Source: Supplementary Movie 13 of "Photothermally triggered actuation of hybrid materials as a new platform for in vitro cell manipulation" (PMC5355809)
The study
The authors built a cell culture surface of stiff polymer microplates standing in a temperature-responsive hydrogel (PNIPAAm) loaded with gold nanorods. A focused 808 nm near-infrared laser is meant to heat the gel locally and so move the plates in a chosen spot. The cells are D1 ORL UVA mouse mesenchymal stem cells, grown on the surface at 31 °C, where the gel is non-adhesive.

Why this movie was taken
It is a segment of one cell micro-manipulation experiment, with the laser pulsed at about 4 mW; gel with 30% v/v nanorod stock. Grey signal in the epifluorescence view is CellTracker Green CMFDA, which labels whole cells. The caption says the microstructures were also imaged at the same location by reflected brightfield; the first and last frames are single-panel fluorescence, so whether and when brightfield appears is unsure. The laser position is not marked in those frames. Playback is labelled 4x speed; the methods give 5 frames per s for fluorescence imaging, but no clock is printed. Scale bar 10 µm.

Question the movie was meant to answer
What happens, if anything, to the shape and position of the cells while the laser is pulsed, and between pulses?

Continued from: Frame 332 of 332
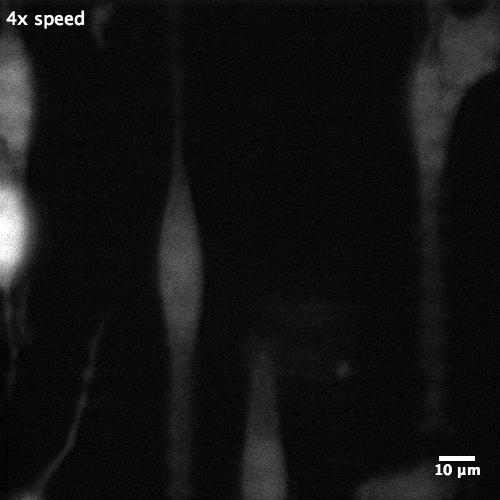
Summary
Stiff plates in swollen, non-adhesive PNIPAAm probably give the mesenchymal stem cells their only footholds, so they lie extended along plate columns, each spanning many plates. Near-infrared pulses heat the nanorods, collapse the gel locally and drag nearby plates and the cells attached to them. I infer nine pulses, each lasting about 5 to 11 frames: 12 to 19, 43 to 53, 94 to 100, 111 to 116, 165 to 174, 304 to 311 and 330 to the end in CellTracker, and 223 to 227 and 262 to 266 in brightfield. At 5 frames per second the movie would last about 66 s and each complete pulse 1 to 2 s, but the timing is uncertain. In CellTracker a haze switches on and off within a frame, probably scattered laser light; the central cell's cross-bands fade and the short tail's flared tip blurs. In brightfield, plates beside the laser spot move about 2 to 4 µm toward it and keep moving while the light is on, then return over roughly 10 to 15 frames. Shared jumps of several micrometres are stage movement.

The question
During pulses, the two cells flanking the heated gap are pulled toward it. The central cell's lower body and tail bend sideways by about 0.3 to 0.8 µm, most at 165 to 174, while its body stays about 12 µm wide. The short tail narrows by about 1 µm at its end, usually leans the opposite way, and seems to reach 1 to 2 µm further along its column, though fading bands make that length less sure. Distant cells hardly move. Between pulses, bands, flared tip and most of the bend return within 10 to 20 frames, but a small offset builds up: the central cell's tail ends about 0.8 to 0.9 µm nearer the gap than it began. No cell visibly retracts, detaches or crawls, so the cells probably follow their plates passively and largely reversibly. The leftover offset probably reflects gel that has not fully reswollen, since plates without cells also stay partly displaced between pulses in a companion movie. The limits are refraction by hot gel, focus changes, an unmarked laser, cells mostly invisible in brightfield, and no recovery after 332. Brief stretch is known to lower traction within seconds and let it recover over many minutes in airway smooth muscle cells (PMC2675060); this movie measures no force and is too short to exclude such a response.

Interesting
First, cytoplasm shows bands with the plate period, about 8 µm, suggesting that the cell dips between plates or grips each one. The match to the plates is strong, but the cause is uncertain, since plates could alter the collected light. Confocal depth stacks with a membrane dye and paxillin-GFP would separate these.

Second, the short and right-hand tails end in faint crossbars wider than the tail itself. These could be terminal adhesions spread along one plate, bearing much of the cell's tension. Confidence is moderate; the short tail's bar returns after pulses, but its visibility varies with focus and display. Vinculin imaging, or pulsing the end plate with and without a myosin inhibitor, would test this.

Third, a very bright, compact body joins a banded neighbour through a dim, narrow neck that persists through the pulses. They could be recent daughters, two touching cells or one constricted cell. Confidence in any one is low. Nuclear and membrane labels, a midbody marker and longer lineage imaging would decide.

